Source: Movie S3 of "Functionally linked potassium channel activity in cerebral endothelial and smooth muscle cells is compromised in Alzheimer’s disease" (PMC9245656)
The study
The authors examine calcium signalling, potassium channels and diameter control in brain surface (pial) arteries from an Alzheimer's mouse model, and in healthy arteries exposed to the peptide amyloid-β(1-40).

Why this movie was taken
It is the control for the peptide test. An isolated, pressurized pial artery from a healthy 12-week-old C57Bl/6J mouse was loaded with the calcium dye Fluo-4-AM and filmed by high-speed spinning-disk confocal microscopy. The legend does not name the treatment; the frame label "Scrambled" indicates the scrambled(1-40) control peptide. The signals studied are in arterial smooth muscle cells. Upper panel: the artery, Fluo-4 fluorescence shown in blue to white, brighter when calcium is higher. Lower panel: a spatiotemporal map; each column is one active site, and each mark is a calcium event (width, spatial spread; length, duration; colour intensity, relative calcium release). The map is already present, dimmed, in the first frame. Printed clock 0.00 to 31.07 s; scale bar 15 µm.

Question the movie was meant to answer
What calcium events occur in the artery wall with the control peptide, where, how large, how long and how often?

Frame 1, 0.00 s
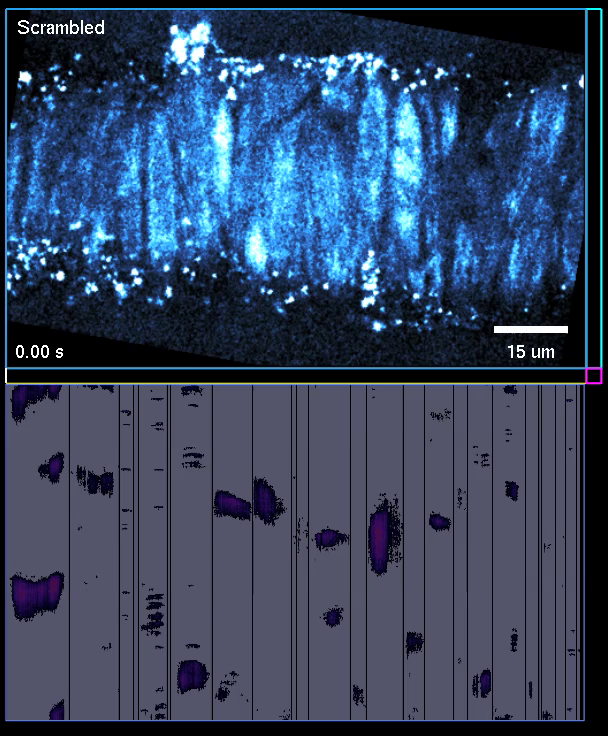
The smooth muscle cells of this pial artery wrap around the vessel, so they lie side by side as narrow bands across its long axis, and Fluo-4 reports calcium inside them. In pressurized arteries generally, calcium entry and waves can support contraction. Sparks, brief releases from the sarcoplasmic reticulum through ryanodine receptors, instead open nearby BK potassium channels, hyperpolarizing the membrane and opposing constriction. The scrambled peptide, presumably present here, provides the baseline for judging whether amyloid-β(1-40) disturbs this brake.

At time zero, the cells differ in signal: a few bands, or parts of them, stand well above their neighbours. These could be cells with raised calcium, but uneven dye loading could look the same in one frame. The intense puncta along the vessel edges are probably dye trapped in compartments or outer-wall cells rather than sparks; persistence would support that.

The precomputed map shows what is to come. Marks at its starting edge indicate that a few sites, most clearly the first, are already active. Elsewhere, thin repeated marks show brief releases, some perhaps sparks, which similar artery work defines as under 0.4 s and 5 µm [PMC10433456]. Broader marks last seconds (the longest over 7 s, if the map spans the clock) and look more like waves or sustained rises. Sites mostly fire at different times, suggesting largely local rather than vessel-wide signalling.

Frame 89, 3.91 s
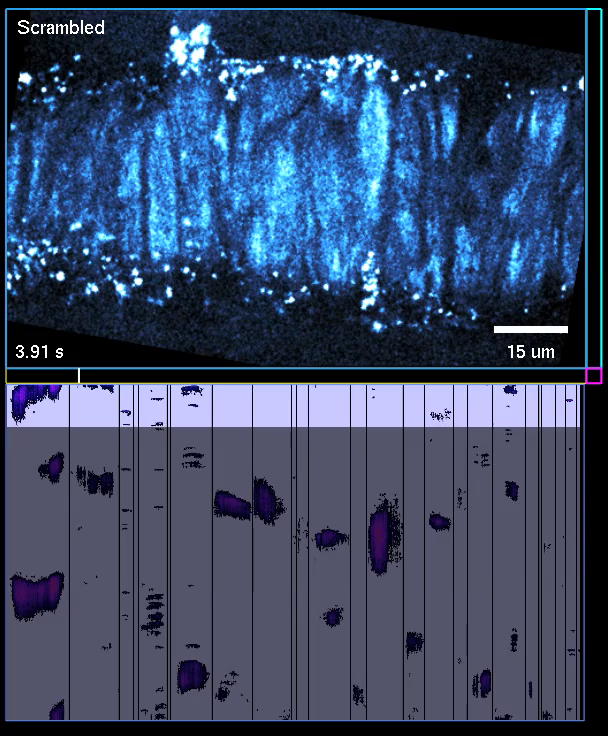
Calcium falls back in the smooth muscle cells that began raised, each on its own schedule, so their strong signal was mostly calcium rather than uneven dye loading. A narrow cell near the middle is half-cleared by about 0.6 s, while the broader cell beside it flashes at 0.2–0.8 s and again near 2.0 s. In a cell farther along, the peak shifts from the upper part to the lower end over about 1 s, and that end clears last, mostly by 3.9 s. This looks like a wave, probably passed along by successive release from the sarcoplasmic reticulum, with pumps then clearing the calcium.

A patch at another cell's lower end, about 5 by 8 µm, stays intense to 0.9 s, then flashes more briefly near 2.1, 2.8 and 3.2 s. It probably marks a store that partly recovers and releases again. It is far larger than a single spark, about 2.4 µm wide in another small artery [PMC3170618].

The steadily bright cell beside the wave-carrying one shows short upper-half rises near 0.7, 1.4 and 3.8 s, so part of its signal is calcium. Vessel width does not visibly change, and the edge puncta persist, as trapped dye would.

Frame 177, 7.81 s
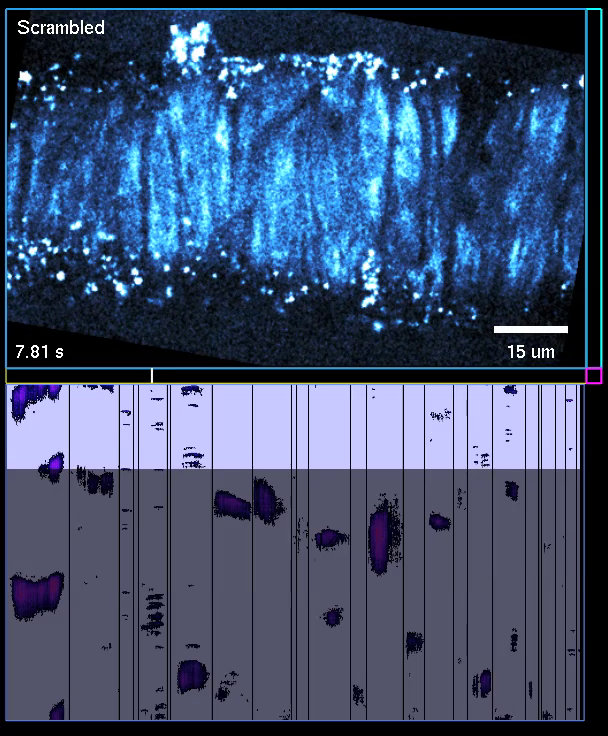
Smooth muscle cells release calcium in turn, on two timescales. The patch at one cell's lower end, the site that fired at the start, flashes near 4.3, 4.6 and 5.3 s and is back near baseline by about 6 s. The train fits a local store releasing, partly refilling and releasing again before it runs down.

The broader cell next to the narrow mid-segment cell then gives three flashes, near 5.9, 6.6 and 7.5 s, the second reaching along roughly 24 µm of it. Three brief map events at one site match them, so this cell repeatedly recruits release without sustaining it. The narrow cell starts to rise from its lower part as the last flash fades.

In the cell beside the steadily bright one, which carried the earlier wave, calcium rises at the upper tip from about 6.3 s and moves down at roughly 13 µm/s, weakening as it goes. By 7.81 s it is high over about 16 µm of the upper half, with only a faint rise below. Partial store refilling or locally sensitive release channels could make the wave fail partway.

The vessel keeps its width, so these signals produce no visible constriction.

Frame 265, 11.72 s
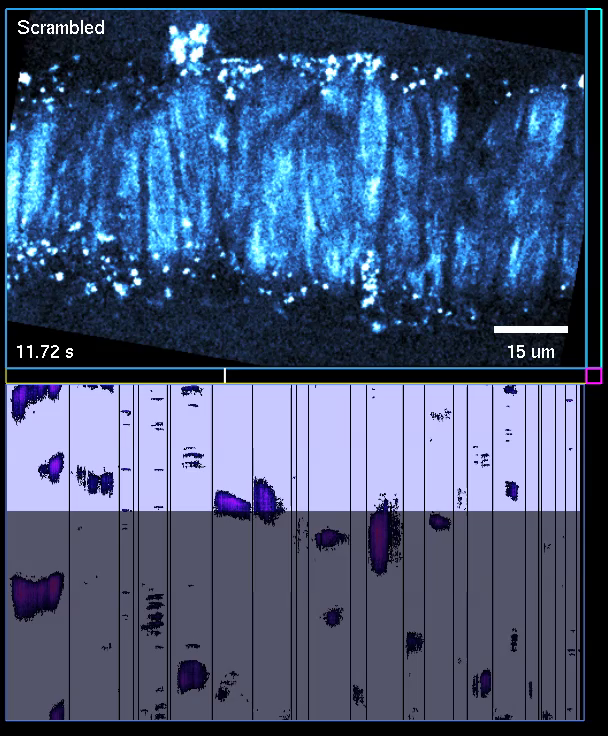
Calcium release returns to two sites that were active at time zero and also starts in smooth muscle cells that had been quiet. The cell beside the steadily bright one loses its upper-half signal between about 8.3 and 9.5 s, and its lower half never follows beyond a faint rise. The map agrees: this event fills only part of a site that the earlier one spanned, so the wave probably failed partway.

The narrow mid-segment cell, raised at the start, fires again along about 22 µm, lower part slightly first, peaks near 8.9 s and is nearly quiet by 11 s. The lower-end patch also flares again, from 8.9 to 10.8 s over about 5 by 9 µm, too big and slow for a single spark, so clustered store release is more likely.

At the far end of the segment, a cell at the edge of view rises from its lower part from about 8.6 s, and the cell beside it follows from about 9.8 s, spreading upward at roughly 15 µm/s. Both remain raised at 11.72 s. Coupling, a shared stimulus or chance could explain the overlap. A fainter patch at the opposite end lasts from about 9 to 11.4 s, and a thin mid-segment cell begins a slow rise near 10 s. Vessel width holds.

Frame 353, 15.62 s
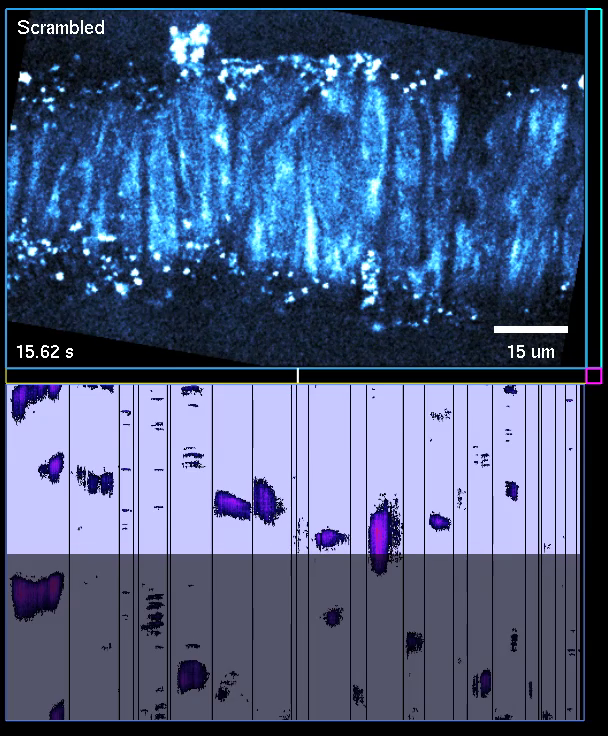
Smooth muscle cells now show how differently they can handle calcium: most rises clear within about two seconds, but one is sustained. In a thin mid-segment cell, distinct from the narrow one that fired earlier, the slow rise that began mid-cell near 10 s reaches the lower end by about 12 s. It peaks around 13.7 s and is still raised at 15.62 s, most strongly over roughly 15 µm of the lower half and weakly above. The map's longest event, about 10.5 to 17.7 s, matches it. So slow a spread, then a long plateau, is unlike the faster waves. Release is probably being renewed, perhaps through IP3 receptors or supported by calcium entry, so that it keeps pace with the pumps; Fluo-4 cannot tell these sources apart.

An adjacent cell's lower end rises alongside it at about 12.0–13.3 s and then clears. The recurrent lower-end patch follows its long flare with short flashes near 11.8, 12.4, 13.5, 14.5 and 15.2 s, the same sequence as at the start, as if a partly emptied store were releasing in small steps. The far-end cells clear by about 13 s, while a band near them is raised from 13.5 to 15.0 s over nearly 20 µm. The vessel does not visibly narrow.

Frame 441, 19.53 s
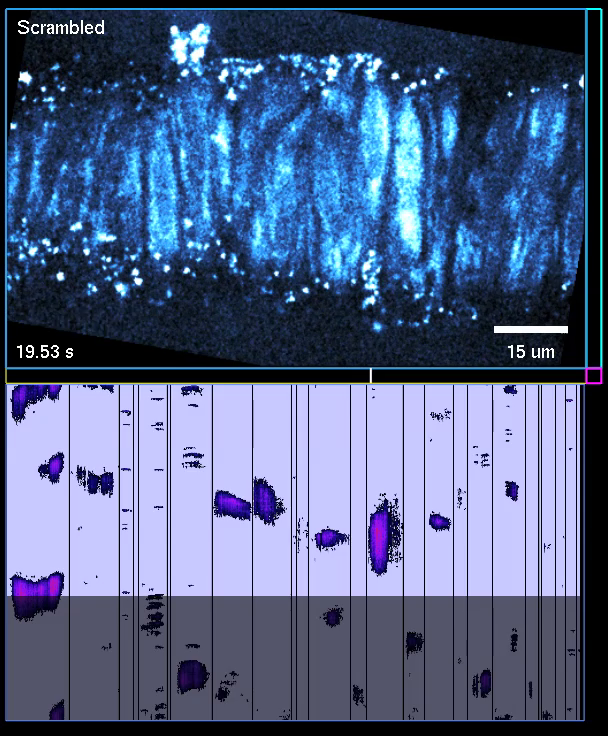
One smooth muscle cell now recruits release sites along nearly its whole length, while the sustained rise in the thin mid-segment cell ends. That cell stays high until about 16.9 s, then fades by 18.3 s, so pumping and extrusion finally outpace its calcium supply.

The cell beside the steadily bright one, whose previous event stopped partway, starts at about 17.4 s. By 18.8 s calcium is high over roughly 30 µm, and it remains high at 19.53 s. Its upper end leads, the lower end follows about 0.3 s later and the middle fills last, near 18.3 s, suggesting two starting points whose waves meet rather than a single sweep. The cell had about 8 s of quiet beforehand, compared with about 3 s before the partial event. This supports the idea that refilled stores allow full spread, although one cell cannot prove it.

The steadily bright neighbour starts to rise in its upper half from about 18.5 s, far less strongly in proportion. This could be coupling, a shared stimulus or coincidence. The narrow cell that fired near 9 s shows only a modest rise, greatest near 17.7 s. Vessel width holds, so even a whole-cell event does not visibly constrict the artery.

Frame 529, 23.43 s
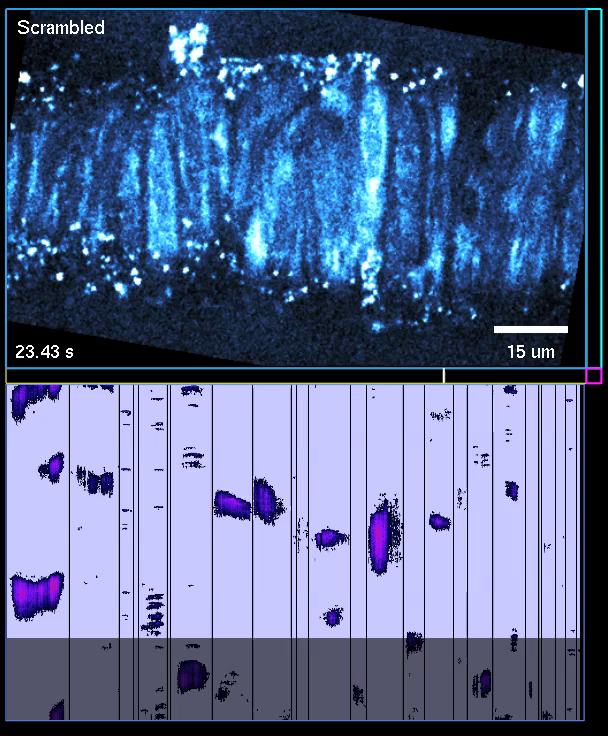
Pumps and extrusion now clear the whole-cell calcium rise, while the steadily bright cell beside it begins its own long event. The first cell clears from its upper part down: its lower half is still raised near 21.3 s and nearly quiet by 22.3 s, so the event lasts about 4.6 s. No lasting plateau follows, suggesting that its calcium supply stopped soon after full spread.

The steadily bright cell stays raised in its upper half to about 23.4 s, with stronger bouts near 19.8, 20.5, 21.5 and 22.3 s. From about 22.7 s its lower part rises steeply, over much of that half by 23.43 s. A map site with a train of marks at these times matches it. Each bout covers about 14 µm, so these are repeated releases from many sites on a raised background, not single sparks. Calcium building up in the upper half may have primed the lower stores, although the two parts could also be separate sources.

Toward the far end, the band that fired near 14 s rises again, more weakly, at about 20.7–22.5 s. The recurrent lower-end patch restarts near 22.6 s, over roughly 5 by 12 µm at 23.43 s, and stays confined. Vessel width still holds.

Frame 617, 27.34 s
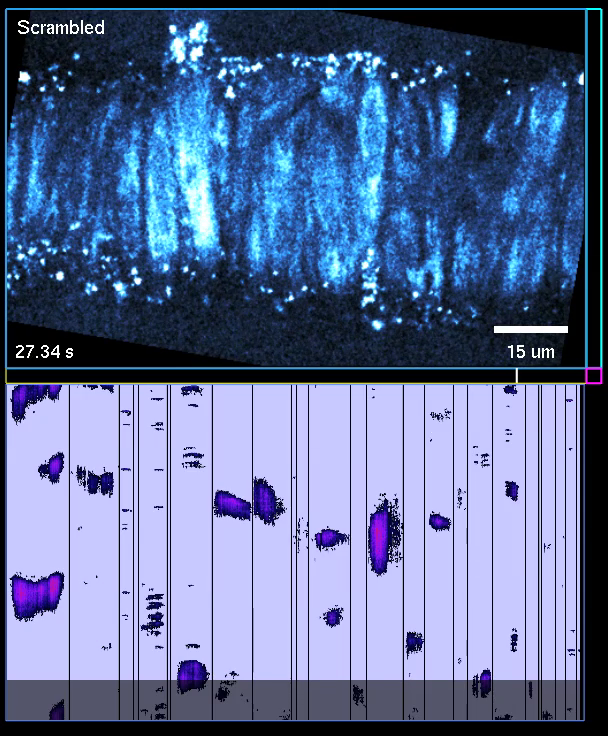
A new whole-cell wave now starts in the broader smooth muscle cell beside the narrow mid-segment one, as two other sites shut down. The lower-end patch is still strong at 24.14 s, half-cleared by about 24.9 s and nearly gone by 25.7 s, so it never became a wave. The steadily bright cell's lower half peaks near 23.8 s and then falls to a modestly raised level by about 25.4 s.

The broader cell first gives a brief release at 24.0–24.5 s over about 16 µm, while the narrow cell beside it also rises modestly. From about 25.5 s it fires again from its upper-middle part. Calcium spreads a little upward and, more clearly, downward at roughly 12 µm/s, reaching the lower end near 26.9 s. By 27.34 s about 27 µm is high and the lower half is brightest. This is a travelling wave from one region, probably carried by successive store release.

The same cell gave only brief flashes at 6–7.5 s and 24 s. Stores may since have filled enough for local release to spread, or IP3 may have risen; the movie cannot separate these. A far-end cell also rises again from about 26.4 s, less than before. Vessel width holds.

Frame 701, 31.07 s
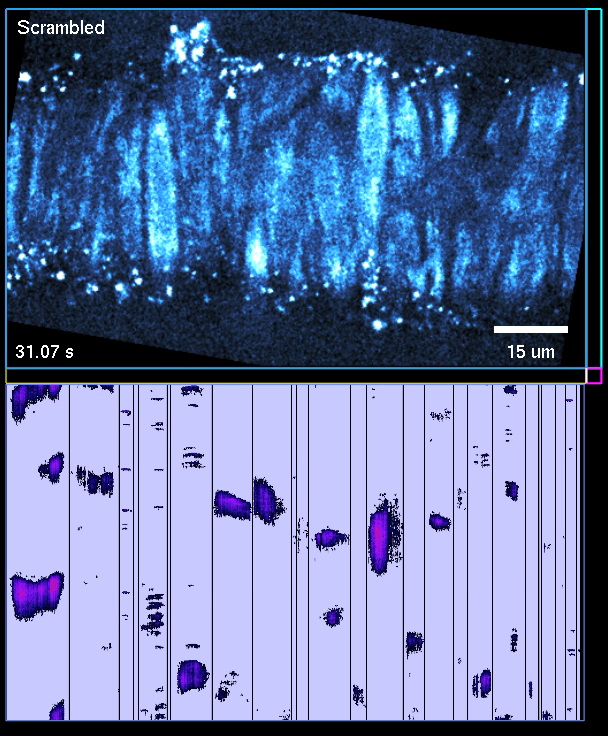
Smooth muscle cells end the recording as they began, with one clearing calcium while others start new release. The cell that carried the wave loses signal from its upper part first, by about 28.2 s, and from its lower half last, and is near baseline by 29.3 s. Its event lasted about 3 s on the map. The far-end cell's weaker second rise also ends near 29.4 s.

The cell that carried the earlier whole-cell event fires again. From about 29.2 s its upper end is active, widening downward, and its upper part is strongly raised by 30.44–31.07 s. It had rested roughly 7 s, almost as long as before the full event, so rest time alone may not set spread; the recording ends before its extent is known. The steadily bright cell beside it rises briefly near 28.3 s and again from 29.5 s. The pair overlap as they did near 19 s, but the earlier rise shows this cell can also fire alone.

The recurrent lower-end patch flares within the last 0.6 s, over about 5 by 7 µm, probably clustered store release.

Throughout this control, brief releases coexist with larger rises, mostly bounded by single cells and without visible constriction. Sparks' BK-mediated braking is inferred, since membrane potential was not recorded.

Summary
In pial arteries generally, calcium entry and waves can support smooth muscle contraction, while brief ryanodine-receptor sparks open BK channels and oppose it. In this control artery, individual smooth muscle cells release and clear calcium on largely independent schedules.

Cells already raised at 0 s clear by about 4 s. One of these probably carries a wave, fires again mainly in its upper half (6.3–9.2 s), then along nearly its whole length, about 30 µm (17.4–22 s), and restarts near 29.2 s. A narrow cell raised at the start fires again at 8–10.3 s. Two adjacent far-end cells rise about a second apart (8.6 and 9.8 s). A thin mid-segment cell holds raised calcium for about 7 s (10.5–17.7 s), spreading only slowly. The steadily bright cell has a long event, upper half then lower (18.5–25.4 s). A broader cell flashes repeatedly, then carries a downward wave at roughly 12 µm/s (25.5–28.7 s).

Refilling stores and active pumps probably set this on–off pattern. Waves stop at cell borders and vessel width does not visibly change, but adjacent cells sometimes rise together, so weak coupling or shared input is possible.

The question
Partly answered. With the presumed scrambled peptide, smooth muscle cells show many brief releases and over a dozen larger rises in 31 s. The larger rises range from patches about 5 by 7–12 µm to nearly a whole cell, and last about 1–5 s, with one of about 7 s. Of roughly 60 map marks, only about eight fit the limits for sparks in similar artery work, under 0.4 s and 5 µm [PMC10433456]; the map's width scale is estimated from matched cells. Most other brief marks are larger flashes. Activity is scattered along the wall; some sites fire once, others repeatedly. The full map at 31.07 s shows timing best; 0.00, 15.62 and 23.43 s show patch, sustained and confined rises.

Sparks are identified by size and duration only, release is relative, and several map columns cannot be matched securely to cells. One artery cannot show a peptide effect.

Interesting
1. The cell that fires four times seems to favour its upper end, which leads in the second, third and fourth events. A cluster of easily triggered release channels could act as its pacemaker. Confidence is moderate. Longer recordings, with ryanodine or IP3 receptor blockers and later receptor staining, would test this.

2. One cell's lower end is a recurring hot spot. It has long flares at 0, 9–10.8, 22.6–25 and from 30.5 s. The first two are followed by trains of brief flashes (2–5.5 and 11.8–16 s), then by quiet, without a whole-cell wave in view. A dense local store that empties in steps and refills could explain this. The pattern is fairly certain, the cause is not. Imaging store calcium alongside cytosolic calcium would help.

3. The steadily bright cell rises during each of the four events of the cell beside it, most strongly near 19–23 s, with bouts about 0.7–1 s apart. It also fires alone, for example near 11.4 and 28.3 s, so chance overlap is possible. Confidence in the bouts is good, in coupling low. Blocking gap junctions or calcium entry, with membrane potential recording, would separate these.

